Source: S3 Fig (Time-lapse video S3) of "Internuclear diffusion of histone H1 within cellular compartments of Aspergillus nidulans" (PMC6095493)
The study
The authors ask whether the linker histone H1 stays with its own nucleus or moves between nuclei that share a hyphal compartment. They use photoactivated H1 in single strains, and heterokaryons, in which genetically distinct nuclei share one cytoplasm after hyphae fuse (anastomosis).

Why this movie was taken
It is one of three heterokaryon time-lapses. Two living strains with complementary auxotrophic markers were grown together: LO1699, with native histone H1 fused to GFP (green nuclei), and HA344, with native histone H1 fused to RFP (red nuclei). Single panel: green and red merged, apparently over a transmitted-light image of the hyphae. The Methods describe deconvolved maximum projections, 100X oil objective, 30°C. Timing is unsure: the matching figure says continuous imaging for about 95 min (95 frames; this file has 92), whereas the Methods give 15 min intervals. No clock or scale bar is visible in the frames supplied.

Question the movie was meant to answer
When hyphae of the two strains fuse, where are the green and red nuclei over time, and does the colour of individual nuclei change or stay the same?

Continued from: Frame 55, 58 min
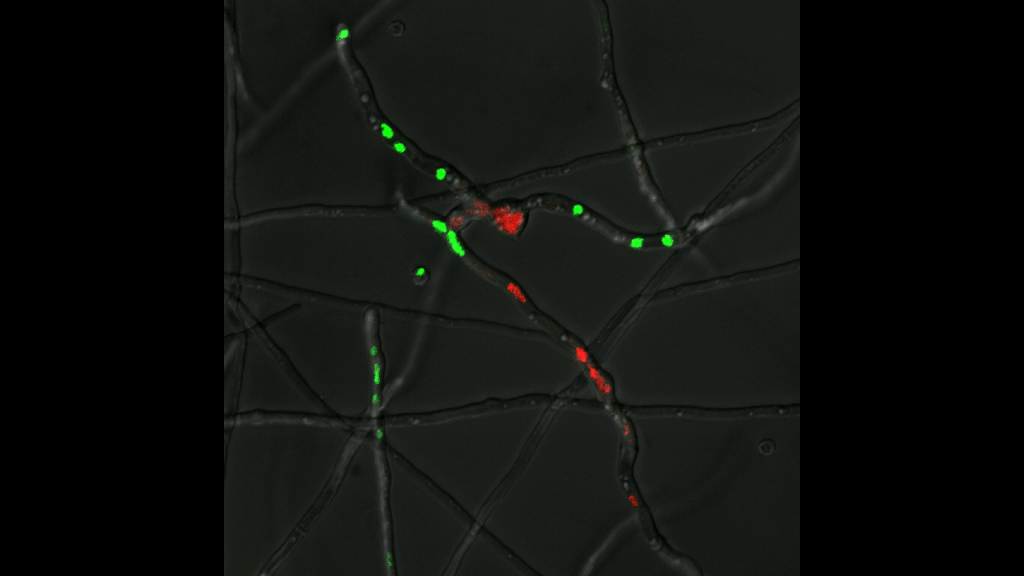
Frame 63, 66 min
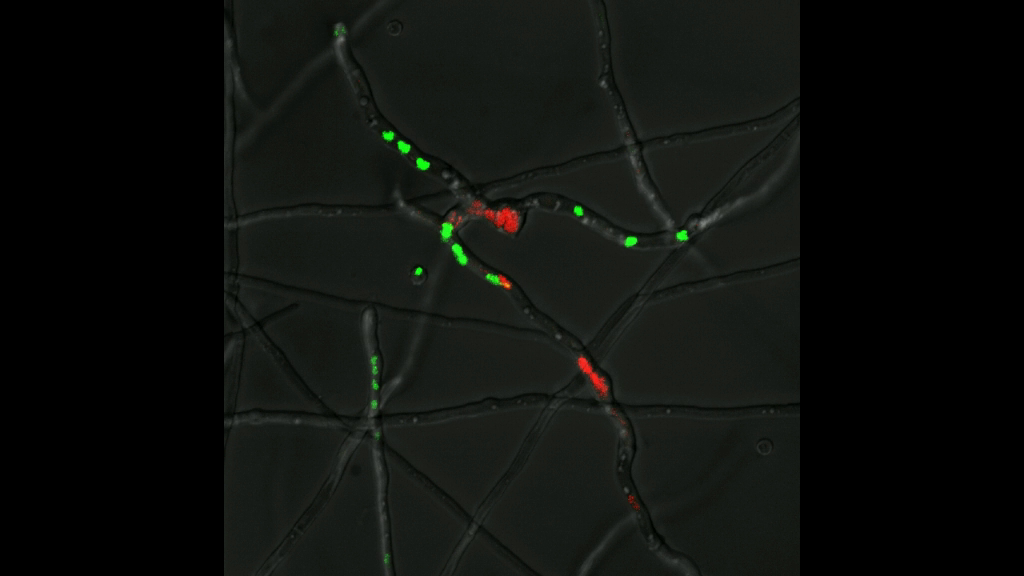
An H1-GFP nucleus now travels down the tube until it meets the nearest H1-RFP nucleus, the strongest sign so far that the two nuclear types share one open compartment. The elongated H1-GFP body stretches and resolves into two by 62 min. With the branch-side body, which slips back into the bend, the junction now shows at least three H1-GFP nuclei. Separation of touching nuclei is likelier than mitosis, though division can't be excluded.

The leading H1-GFP nucleus closes the gap by 65 min while the H1-RFP nucleus creeps toward it, its retreat reversed; such convergence again fits separate motor-driven pulls. At 66 min a small mixed-tag spot appears at the H1-RFP nucleus's far end. The nuclei are probably sliding past each other and overlapping, and one frame can't show H1 uptake; seeing them separate would test this.

In the upper hypha the middle H1-GFP nucleus moves toward the rear one by 61 min, touches it, and three evenly spaced nuclei remain. Farther down the tube, two H1-RFP nuclei close into one mass.

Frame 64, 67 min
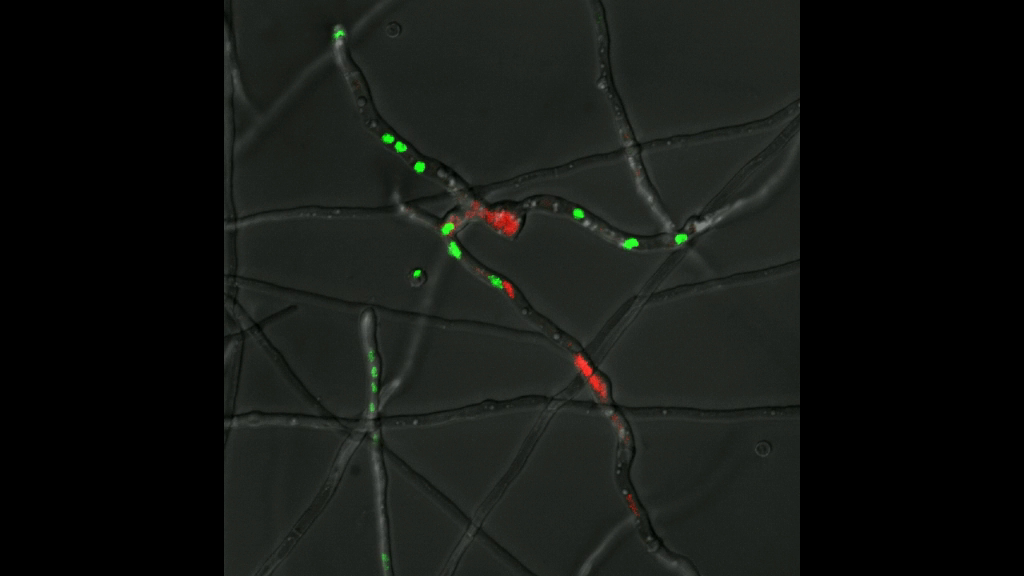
The leading H1-GFP nucleus and the H1-RFP nucleus it met in the tube stay in contact, but each again shows only its own tag. The mixed spot at the H1-RFP nucleus's far end is gone within a minute. H1-GFP built into that chromatin would be expected to persist, so brief overlap is likelier, or movement between exposures of the two channels. A weak exchanged signal could still be hidden, and the nuclei haven't yet separated.

Both move slightly farther down the tube, the H1-RFP nucleus a little more, so its approach has reversed. Meanwhile the H1-GFP nucleus behind them slips back toward the bend and shortens. These opposite movements again fit individual pulling, probably by dynein.

In the upper hypha, the middle H1-GFP nucleus closes on the leading one, breaking the even spacing. Faint H1-RFP grains sharpen in the neck and distant tube as the H1-GFP body at the tip brightens, which suggests a focus change rather than H1 spreading. The paired H1-RFP nuclei farther down resolve more clearly into two.

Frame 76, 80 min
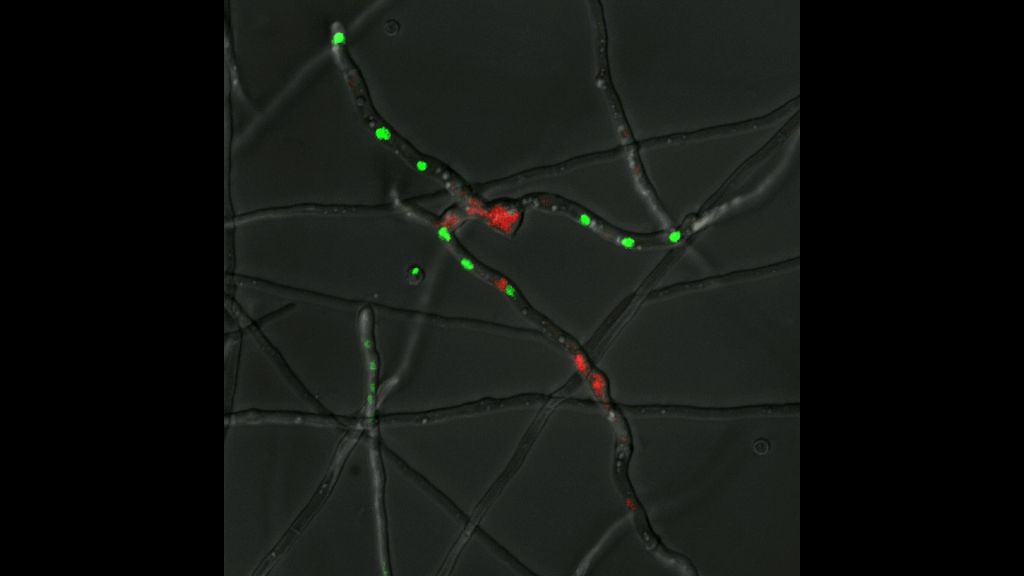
The H1-GFP nucleus passes the H1-RFP nucleus in the tube, and each comes out with its parental tag. They lie end to end at 69 min, side by side and stretched at 72 min, and in reversed order by 74 min. The side-by-side stage supports true passing rather than a swap of tags. It also makes the overlapping hyphae I first considered unlikely, and strongly supports a shared lumen with no septum between the nuclei here. The passing needs opposing forces on the two nuclei, probably from motors on microtubules, and chromatin soft enough to deform; both shorten by 80 min.

They remain in contact, so weak H1 exchange could still be hidden. The passing nucleus is grainier and dimmer than other H1-GFP nuclei, perhaps from depth, but its neighbour gains no visible H1-GFP.

The following H1-GFP nucleus also moves down the tube, stretching around 74 min and then compacting. In the upper hypha, three nuclei bunch at 74 min; the rear one then separates while the leading two close into one mass, probably touching.

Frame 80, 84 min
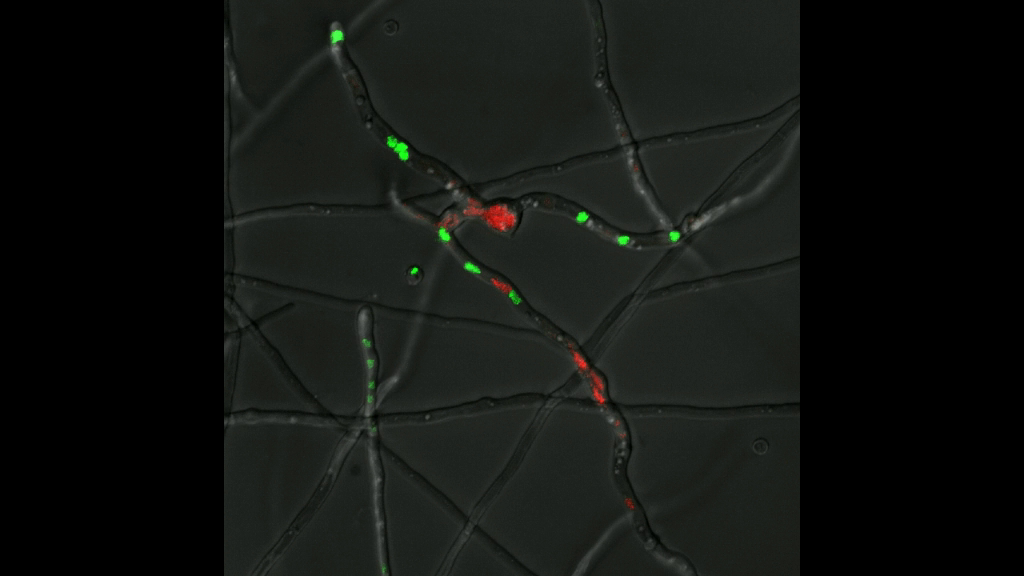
The H1-GFP nucleus and the H1-RFP nucleus it passed now part briefly, and each shows only its parental tag. A clear gap opens between them by 82 min, providing the separation I wanted after the mixed spot at 66 min. That spot was therefore probably overlap, and at least 15 min of close proximity has caused no visible H1 swap. A weak exchange remains possible. By 84 min the two touch again, the H1-RFP nucleus lengthening toward its neighbour as the H1-GFP nucleus backs up slightly, so contact is reversible. The passing nucleus stays patchy, probably from depth or from chromatin-poor regions such as the nucleolus.

In the upper hypha, the rear H1-GFP nucleus moves tipward while the leading mass drifts back and resolves into two around 83 min. All three then cluster, which confirms contact rather than fusion in that mass and again fits opposing motor-driven pulls. The H1-GFP nucleus at the bend stays parked, and the one ahead of it stretches down the tube.

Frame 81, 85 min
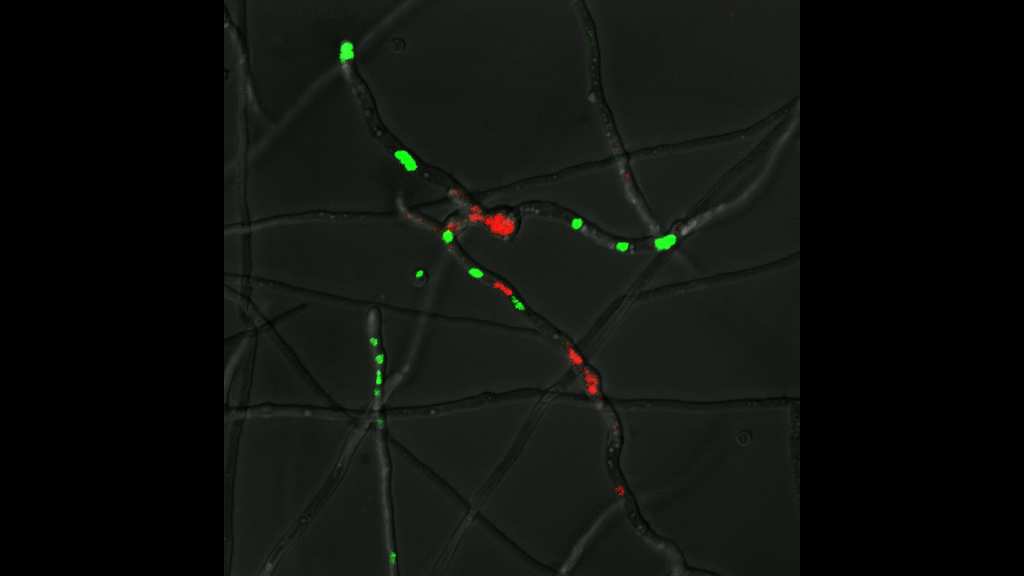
The H1-GFP nucleus that passed the H1-RFP nucleus slips farther down the tube, stretching a thin tail back toward it, and both still show only their parental tags. A narrow space opens again at the tail, a second brief parting without visible H1 transfer. The whole field is re-imaged about 6% smaller, so most apparent displacement of nuclei is not migration. Measured against neighbouring hyphae, the H1-RFP nucleus barely moves, so the H1-GFP nucleus was probably pulled or released on its own. The trailing tail suggests drag or lingering contact.

The middle H1-GFP nucleus beyond the swollen cell also edges away from it, while its near neighbour stays put, again not expected from bulk flow.

H1-GFP brightens together in separate hyphae and a spore, so focus or exposure changed rather than H1 amount. The upper cluster therefore looks like one solid mass, probably because saturation hides its boundaries. The farthest H1-GFP body beyond the swollen cell widens more than brightening alone would suggest; it could be stretching or a second nucleus coming into focus.

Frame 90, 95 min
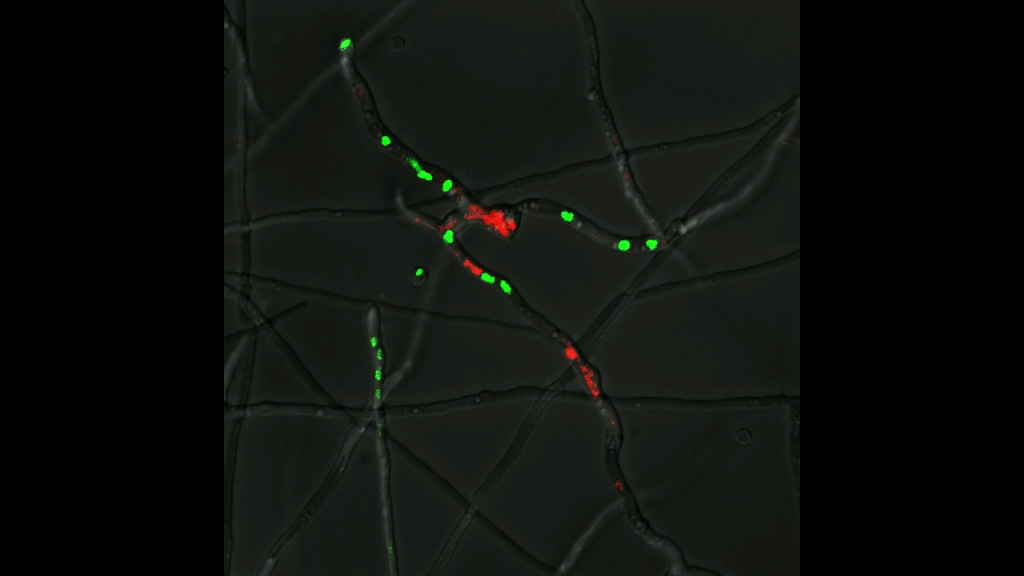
The H1-RFP nucleus passes a second H1-GFP nucleus in the tube, now toward the bend, and both keep their parental tags. The two are close together by 89 min; at 90 min the H1-RFP nucleus slides a thin leading end alongside, and by 91 min their order is reversed, a jump of more than two nuclear lengths in about a minute. The overlap again favors passing over a tag swap, and the burst and thin leading end fit motor-driven pulling, probably by dynein. The two H1-GFP nuclei then draw together, while the H1-RFP nucleus lies behind them, still somewhat stretched. It shows no more H1-GFP than H1-RFP nuclei farther down the tube that met no H1-GFP nucleus. The formerly patchy H1-GFP nucleus looks solid by 94 min, supporting depth as the cause of its dimness.

In the upper hypha, the H1-GFP cluster elongates at 89 min and resolves into three nuclei by 92 min, one tipward and two nearer the swollen cell. This confirms contact; the middle one stretches by 95 min. The far H1-GFP body that widened at 85 min is compact by 88 min, so that change was transient.

Over the movie, nuclei mix and pass without visible H1 exchange, though weak transfer remains possible.

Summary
In fused *A. nidulans* hyphae, nuclei of two strains can occupy one tube, where each is moved separately and could receive H1 made in the shared cytoplasm. At 0 min, H1-GFP nuclei crowd a bend beside a swollen cell filled with H1-RFP signal, and H1-RFP nuclei lie farther down the tube. Until about 58 min, the H1-GFP nuclei shuttle between neck, bend and tube, touching and separating, while the nearest H1-RFP nucleus approaches and retreats. By 65 min an H1-GFP nucleus reaches it; by 74 min their order has reversed, and by 82 min they part. A second H1-GFP nucleus and the H1-RFP nucleus pass between 89 and 91 min. Opposite, bursty movements argue against bulk flow and fit pulling by dynein, which is known to move *A. nidulans* nuclei [PMC6065395]; no motor is visible here. Brightness changes shared by separate hyphae reflect focus or exposure. All times assume about one frame per minute, and the image at 45 to 48 min is repeated.

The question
The movie answers it partly. Where the nuclei go is clear: H1-GFP and H1-RFP nuclei mix and change order in one tube (by 74 and 91 min), yet every nucleus that can be followed keeps its parental tag. The best evidence is the passing at 69 to 74 min, with a clear gap at 82 min, and the second passing, after which an H1-RFP nucleus lies between H1-GFP nuclei at 95 min. After both passings, that H1-RFP nucleus has no more H1-GFP signal than H1-RFP nuclei that met no partner, and H1-GFP nuclei show no H1-RFP. Mixed signal at 31, 45, 50 and 66 min, and where nuclei touched during the first passing, soon disappeared, fitting overlap. Weak exchange could still lie below the display's black level, the time of fusion is unknown, and uncertain timing leaves any exchange rate unknown.

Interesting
1. Nuclei pass within a narrow tube, lying side by side and stretched at 72 min. This could let a heterokaryon mix its nuclei despite tight space. I am fairly sure of the passing, less so of the motor; in an oomycete, depolymerizing microtubules reduces nuclear stretching and active movement [PMC6775453]. A test would be microtubule depolymerization or a conditional dynein mutant, with a nuclear envelope marker to follow deformation.

2. The main H1-RFP mass in the swollen cell stays put, and I saw no compact nucleus leave it. Grainy H1-RFP does gather at the bend end of the neck from 50 to 60 min, as H1-GFP nuclei withdraw, and remains. It could be deformed or trapped nuclei, or degrading nuclei and H1-RFP in a vacuole, perhaps an incompatibility response. Its nature is uncertain; DNA, vacuole and viability stains would distinguish these.

3. The upper hyphal tip shifts by only about a third of a hyphal width, partly through focus, and no division is evident. The hyphae may be starved, light-stressed or paused, making little new H1; stable tags might then partly reflect low synthesis. I am fairly sure of the lack of growth there, but the link to H1 is a guess. A test would be to image growing heterokaryons at lower light, with a mitotic marker and inducible tagged H1.

